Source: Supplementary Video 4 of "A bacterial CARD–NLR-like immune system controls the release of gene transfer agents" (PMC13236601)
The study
GTAs are domesticated, phage-like particles that package host DNA. Laboratory wild-type cells keep GTA genes off; deleting the repressor gene rogA turns them on. The authors ask how GTA particles leave the host cell, and test a three-gene operon, lypABC.

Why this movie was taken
It is example 1 of two time-lapses following single cells of a ΔrogA ΔlypABC strain (GTA-on, operon deleted). Phase contrast is overlaid with fluorescence. mNeonGreen (green), driven by the promoter of the core GTA gene cluster, reports GTA activation. Propidium iodide in the pad (0.1 µM; apparently the magenta channel, though the paper text does not state the colour) is a DNA stain that enters only membrane-compromised dead cells. In phase contrast, intact cells look dark; the remnants of lysed cells ("ghosts") look light. Cells from early stationary phase sit on agarose made with spent medium, at 30 °C. Single panel; one frame every 10 min, clock printed from 0 to 840 min. Scale bar 2 µm.

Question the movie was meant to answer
In a GTA-on cell without lypABC, do the reporter signal, the dye signal, and the cell's shape and phase appearance change over time, and if so when?

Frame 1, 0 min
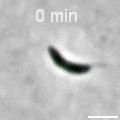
A single *Caulobacter* cell is intact and has barely, if at all, switched on its GTA genes. Its cytoplasm is dense enough to look uniformly dark in phase contrast, and its crescent, about 3 µm long, is smooth. Other work shows that this curvature depends on the filament protein crescentin, acting through the peptidoglycan wall. A faint thin extension at one pole is probably the stalk, which would make this a stalked rather than a swarmer cell.

The cell lacks RogA. In earlier work RogA represses *gafYZ*, whose products directly activate the GTA core cluster (PMC9632790), so losing it frees the activators rather than unblocking the core promoter itself. In the *Rhodobacter* GTA system a small minority of cells makes most of the particles, from early stationary phase (PMC3423380). The particles package fragments of host DNA and are too large to cross an intact envelope; in known GTA producers they leave by lysis. This cell also lacks *lypABC*, so the movie tests whether a GTA-active cell can still break open without that operon.

mNeonGreen is at most a trace along the cell body, so promoter activity is low or only beginning, although autofluorescence could give a similar tint. Propidium iodide shows no clear signal in the cell, so the membranes still exclude the dye. This is the baseline: alive-looking, sealed, and not yet clearly GTA-on.

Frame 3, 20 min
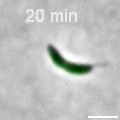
The cell has switched on its GTA core promoter and is now making reporter protein. mNeonGreen rises from a trace at 0 min to a clear signal by 10 min and a stronger one by 20 min, which weakens my earlier alternative of autofluorescence. mNeonGreen must be translated and folded, and its chromophore must mature, before it shines. The promoter therefore probably fired shortly before or around the start of the movie. The cell still has the energy and amino acids for substantial protein synthesis on spent medium.

The reporter fills most of the cell length, as expected for a freely diffusing cytoplasmic protein; its lean toward the outer curve is probably a slight offset between channels. Capsid proteins are presumably being made too, but the reporter shows promoter activity, not assembled particles.

The envelope remains sound: the cell stays phase-dark and curved, with no clear propidium iodide signal. GTA activation has thus begun without immediate loss of membrane integrity.

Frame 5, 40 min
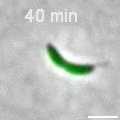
The cell keeps its GTA core promoter working, and its cytoplasm is filling with reporter. mNeonGreen climbs again at 30 min and further at 40 min, with no sign of a plateau. In other bacteria the protein matures within roughly ten minutes, so a rise this long probably needs continuing synthesis, not just late maturation of an early burst. The cell is also growing: both poles have moved outward since 0 min, making it roughly a tenth longer. mNeonGreen is normally stable, and growth this modest dilutes it little, so brightness works more like a running total than a measure of current promoter rate.

The envelope still holds. A leaky cell would lose this small soluble protein, yet mNeonGreen stays inside, propidium iodide remains without clear signal, and the crescent and stalk-like extension persist. The body looks less dark mainly because reporter light is overlaid on it, so this is not evidence of ghost formation. The cell has a slight waist near its middle, possibly a shallow division constriction, but it does not clearly deepen.

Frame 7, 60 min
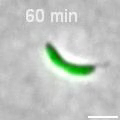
The cell is still adding to its reporter pool an hour into the movie: mNeonGreen brightens at 50 min and again at 60 min, without a plateau. Ribosomes and energy supply must therefore still be working, so GTA activation has not yet shut down host metabolism. If the core cluster's own genes follow the same promoter, capsid and DNA-packaging proteins are probably building up alongside, though no particles can be seen here.

The envelope remains closed. The faint glow around the cell grows with the signal inside, so it is more likely spread light than leaked protein, and propidium iodide still shows no clear signal.

The crescent goes on lengthening at both poles and is now about 15% (roughly half a micrometre) longer than at 0 min. The wall is evidently still being enlarged while the GTA genes are on, which is a second sign of a working metabolism. The mid-cell waist persists without clearly deepening, so this growth is elongation rather than visible division.

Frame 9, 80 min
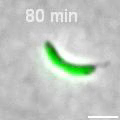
The cell is still making reporter 80 min in, so its GTA programme and its protein synthesis continue together. mNeonGreen brightens at 70 min and again at 80 min, now close to the display's ceiling, so a later levelling-off need not mean that the promoter has stopped.

The cell also continues to elongate. Since 0 min each pole has moved outward by about a quarter of a micrometre, for a gain of roughly 15–25% in length; reporter glow blurs the exact figure. Movement at both ends argues against a tilt or pivot and favours growth. If so, the cell is still inserting peptidoglycan, which in other work on *Caulobacter* happens along the side wall and, before constriction, from mid-cell outward (PMC8429850). The bend looks preserved and no constriction is clearly deepening.

The envelope remains sealed: mNeonGreen is retained, the poles stay phase-dark, and propidium iodide gives no clear signal. GTA activation has so far neither killed this cell nor visibly weakened its wall, as rounding or bulging would suggest.

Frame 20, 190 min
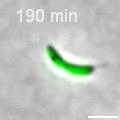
The cell stops accumulating reporter and then abruptly contracts, so the productive phase gives way to physiological decline. mNeonGreen levels off at about 90–110 min, although display clipping hides part of any further gain. The cell keeps elongating until 110 min, when it is about a quarter longer than at the start. By 120 min both poles have drawn in by about 0.2 µm each, roughly a tenth of the length, and the cell stays slimmer. That is too fast for wall remodelling; it probably lost turgor, letting the stretched wall recoil, perhaps because ion gradients or energy supply failed. Other cells of this strain contract as suddenly but at different times, which argues against pad drying. Companion cells that keep *lypABC* shorten similarly at the moment they lyse, at about 90–130 min. This cell may therefore have passed the trigger step without the rupture that follows.

In the same frame a mNeonGreen-poor patch appears in the arm away from the stalk-like extension, and it persists to 190 min. Something there probably excludes reporter, such as compacted DNA, aggregated protein or packed particles; these frames cannot say which.

mNeonGreen then dims gradually. Most is retained, and without clear propidium iodide signal or a phase-light ghost, the cell has not lysed.

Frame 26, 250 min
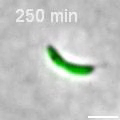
The cell has settled into a quiet, intact state in which reporter loss outpaces any new synthesis. mNeonGreen fades gradually from 190 to 250 min, without a sudden drop. A hole large enough to pass this small protein would probably empty the cell within a frame or two, so bleaching without replenishment is the likelier cause; slow proteolysis or a very slight leak could add to it. The promoter may be off, or translation may be failing; the reporter cannot tell these apart.

The contraction has stopped: length, bend and stalk-like extension hold steady. That favours a discrete physiological event before 120 min over continuous pad drying. The reporter-poor patch also stays put. Free protein mixes across a bacterium within seconds, so a lasting gap means that something there keeps excluding it, still unidentified.

The cell remains phase-dark, with no clear propidium iodide signal inside. Some two hours after contracting, it has not lysed, though intact does not mean viable.

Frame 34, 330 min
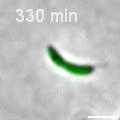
The cell remains a sealed, non-growing body, and nothing suggests that its GTA promoter is refilling the reporter pool. mNeonGreen declines gradually through to 330 min, on both sides of the reporter-poor patch and without a sudden step. That fits bleaching or slow turnover outpacing synthesis better than a rupture, although a very slow leak is still possible.

The cell stays strongly phase-dark as the overlaid reporter light fades, so it has kept its dense contents. Propidium iodide gives no clear signal inside, so the inner membrane probably still excludes it. Length, bend and stalk-like extension hold, with no swelling, bulging or further shrinkage. A shallow indentation on the outer curve beside the patch persists but does not deepen convincingly, so it is not evidence of division.

More than three hours after contracting, this GTA-activated cell without *lypABC* has not lysed. That agrees with a role for the operon in lysis, but one cell cannot prove it, and later lysis remains possible.

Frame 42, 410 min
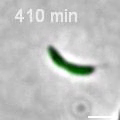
The cell stays in the same sealed, inactive state, and its reporter pool keeps running down without visible replacement. mNeonGreen dims a little in almost every frame from 330 to 410 min, in both arms and with no step. Loss in small increments fits bleaching at each exposure, with little new synthesis, better than a membrane breach. The promoter could still be weakly active below that loss.

The cell body remains strongly phase-dark, so its bulk contents have not escaped. Propidium iodide shows no clear signal inside; the faint tint in the bright halo lies outside the cell and does not build up as DNA-bound dye should. If GTA packaging has enclosed or depleted much of the host DNA, the dye could understate leakage, but the retained density argues independently against lysis.

Length, bend and stalk-like extension are unchanged, so the wall still holds its shape about five hours after the contraction, with neither regrowth nor disintegration.

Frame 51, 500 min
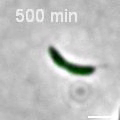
The cell remains sealed and inactive, with no visible sign of recovery or lysis between 410 and 500 min. mNeonGreen keeps fading gradually in both arms, without a step, so the cell is still not replacing what it loses through bleaching or slow turnover. The steady rate, with the signal halving about every two and a half hours since 190 min, fits such a first-order loss. The arm away from the stalk-like extension remains the dimmer one, but as the whole signal sinks toward the dark cell body, the reporter-poor patch becomes harder to separate from its surroundings. That blurring need not mean that whatever excludes the reporter has dispersed.

The body stays fully phase-dark while the reporter dims, so the cell is not emptying its bulk cytoplasm, and propidium iodide still gives no clear internal signal. Length, bend and stalk-like extension also hold, but shape alone says little about the wall: companion cells that lyse keep their crescent as pale ghosts. The retained density is the better evidence against lysis. More than six hours after contracting, the cell is probably metabolically failing or dormant, with any GTA particles it made still trapped inside; neither viability nor particles can be seen directly.

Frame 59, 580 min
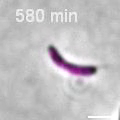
The cell has now lost its membrane barrier, and so has very probably died, but it has not burst. mNeonGreen, after its slow fade, falls by about a third between 540 and 550 min, is mostly gone at 560 min and absent by 570 min. Propidium iodide is absent inside at 550 min, barely visible at 560 min, clear by 570 min and stronger at 580 min, so the dye is crossing the envelope and binding nucleic acid. The breach therefore probably passes small proteins too, and opens slightly before enough dye has bound to be seen; quenching or denaturation could also contribute.

The cell also changes shape. Both poles move outward, lengthening it by about 5% between 540 and 580 min, and its interior becomes slightly less dark. Some soluble material has probably left, and the envelope partly relaxes from its earlier contraction as water and solutes equilibrate. Most dense material nevertheless remains. This looks like late permeabilization, over seven hours after the contraction, rather than explosive lysis, and such a leak need not let GTA particles out.

Propidium iodide fills much of the body but is weak at the stalk-side pole, probably reflecting where nucleic acid lies. Its strength weakens my earlier worry that packaging might leave too little DNA to stain.

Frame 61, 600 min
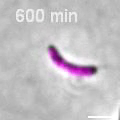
The dead cell keeps loading propidium iodide, so its envelope stays open and more dye is reaching nucleic acid inside. The signal climbs at 590 min and again at 600 min, with no plateau. A build-up over at least half an hour suggests restricted entry or gradually exposed binding sites rather than one wide rupture, though the low dye concentration could also slow it. mNeonGreen shows no return.

Both arms now stain strongly, including the one that held the reporter-poor patch. Nucleic acid is therefore present there, but that does not separate compacted DNA from packed particles. The stalk-side pole stays weakly stained while the rest brightens, so it probably contains little accessible nucleic acid. The lean toward the outer curve resembles the earlier reporter offset.

The cell keeps its crescent and remains phase-dark beneath the dye, with no ghost forming and little further change in length. It is this density, more than the outline, that separates it from a lysed cell, since lysed companions keep their curve too. This death therefore remains permeabilization without visible emptying.

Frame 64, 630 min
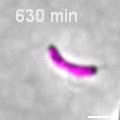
The dead cell is still taking up propidium iodide about an hour after the dye first became clear, so its nucleic acid is not yet saturated. The signal climbs gradually at 610, 620 and 630 min, most strongly in the stalk-side arm. A dye this small should cross agarose quickly, so the slow step is probably passage through a partly permeable envelope, or loosening of proteins that shield the nucleic acid.

The tips of both poles stay poorly stained, while the arms between them brighten. In other work on *Caulobacter*, PopZ assemblies at the poles exclude ribosomes and other large cytoplasmic molecules (PMC9926476), so they may hold little nucleic acid, though PopZ is not labelled here.

mNeonGreen does not return. The poles and inner edge stay phase-dark, and the crescent holds. The slightly fuller outer edge is not a bulge: a small out-of-focus body that has been crossing the field now overlaps that edge. The cell's dense contents thus outlast membrane failure, still without a ghost.

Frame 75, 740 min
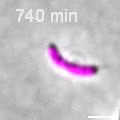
Propidium iodide loading in the dead cell is nearing its end: total signal levels off by about 660 min, after which only the arm away from the stalk-like extension still brightens slightly, to 740 min. Staining thus evens out along the body, although the stalk-side arm is near the display ceiling and could hide further gain. Dye should cross a bacterium within seconds, so the lagging arm probably holds nucleic acid that is less accessible, either compacted or protein-bound. The reporter-poor patch lay in this arm, which fits but does not show packed particles. Scarce dye captured first by sites elsewhere could also delay it.

Both pole tips stay poorly stained. The outer edge looks smooth again by about 670 min, as the out-of-focus body passes behind the cell.

The cell slowly lengthens by a further 0.15 µm or so, mostly at the pole away from the stalk-like extension. A dead cell cannot be growing, so its envelope is probably relaxing passively, perhaps as the wall loosens. Nearly three hours after the dye became clear, it keeps its crescent and phase-dark body, with no ghost, so this *lypABC*-less cell has still not emptied.

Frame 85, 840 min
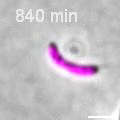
The dead cell persists as a dye-filled, dense body and releases nothing visible. The rounded, ringed object that appears beside the inner curve from about 740–760 min is not a bleb. It is the same out-of-focus body that entered the field at about 310–330 min, approached the outer curve, passed across the cell and now leaves on the other side. It keeps much the same course throughout, at about 0.1 µm per 10 min, so it is probably debris at another depth rather than anything made by this cell. It therefore says nothing about particle release.

Propidium iodide is nearly steady, suggesting that accessible sites or local dye are close to exhausted, although display saturation could hide more. Both pole tips remain dark. The cell gains perhaps another 0.1 µm in length, continuing its slow passive relaxation, while its crescent persists.

This *lypABC*-less cell thus activated GTA genes and died about nine hours later, yet never became a ghost. Four companion cells with *lypABC* intact lost their reporter and turned phase-light within about 10–20 min, at roughly 90–130 min. That contrast is consistent with the operon driving lysis, but a few example cells cannot give its frequency.

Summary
In this ΔrogA cell, loss of the repressor frees the activators GafYZ, and the GTA core promoter fires. Without *lypABC*, the cell later dies without bursting. mNeonGreen is at most a trace at 0 min, clear by 10 min and near the display ceiling at 80 min, so transcription and translation continue in a sealed cell. The cell grows meanwhile: both poles move outward, and by 110 min it is about a quarter longer than at the start.

Between 110 and 120 min it shortens by about a tenth, probably through turgor loss, and a reporter-poor patch appears. Until about 540 min it stays phase-dark and dye-free while mNeonGreen halves about every two and a half hours, probably by bleaching or turnover without replacement. Between 540 and 570 min mNeonGreen is lost and propidium iodide enters, so the membrane has failed. Dye accumulates until about 660 min, then nearly levels off. The cell re-lengthens slightly after the breach but stays dense to 840 min. Known GTA producers release particles by lysis; here any particles are probably trapped, but none are visible.

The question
All three readouts can be followed, and two change strongly. The reporter rises by 10 min, is very bright at 80 min, is much faded by 330 min and is absent by 570 min. Propidium iodide is absent at 550 min, clear by 570 min, strong at 600 min and still present at 840 min. Shape changes modestly: elongation to 110 min, contraction by 120 min, a long stable period, then slow re-lengthening from about 560 min. The crescent is preserved, and the body never becomes a phase-light ghost.

For this cell the answer is clear, apart from display saturation and dye overlay on the phase image. Whether *lypABC* is needed for lysis is answered only partly. In the companion movies, four cells with *lypABC* lyse at about 90–130 min, and two more ΔlypABC cells do not become ghosts by 840 min. Frequency still requires many cells, complemented controls and GTA-off cells.

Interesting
1. The cell contracts between 110 and 120 min, more than seven hours before dye entry. Two other ΔlypABC cells contract as suddenly at other times, and *lypABC*-positive cells shorten like this as they lyse. A membrane or energy failure may therefore come on schedule, with *lypABC* needed to turn it into rupture. In phages, a holin opens the cytoplasmic membrane before an endolysin attacks the wall (PMC9239132), but any early lesion here must be too small to pass mNeonGreen or propidium iodide. I am sure of the shortening, not of its cause. A membrane-potential dye, an ATP sensor and GTA-off cells on the same pad would test it.

2. The arm away from the stalk-like extension holds a reporter-poor patch from 120 min. A small dark spot persists on the inner edge nearby at 600 and 840 min, beneath the dye. This could be packed particles, an aggregate or compacted DNA. I am moderately sure of the patch, but not that the spot is the same structure. Tagged capsid protein, a DNA label and cryo-electron tomography, with a capsid mutant, could identify it.

3. The cell lengthens again as it dies, by about 5% between 540 and 580 min and more slowly afterwards, when it cannot be growing. The envelope may relax passively once the barrier fails, or the wall may slowly loosen. I am fairly sure of the lengthening here, but a stained cell in the second ΔlypABC movie did not show it. A wall or membrane label with z-stacks, in more cells, would test it.

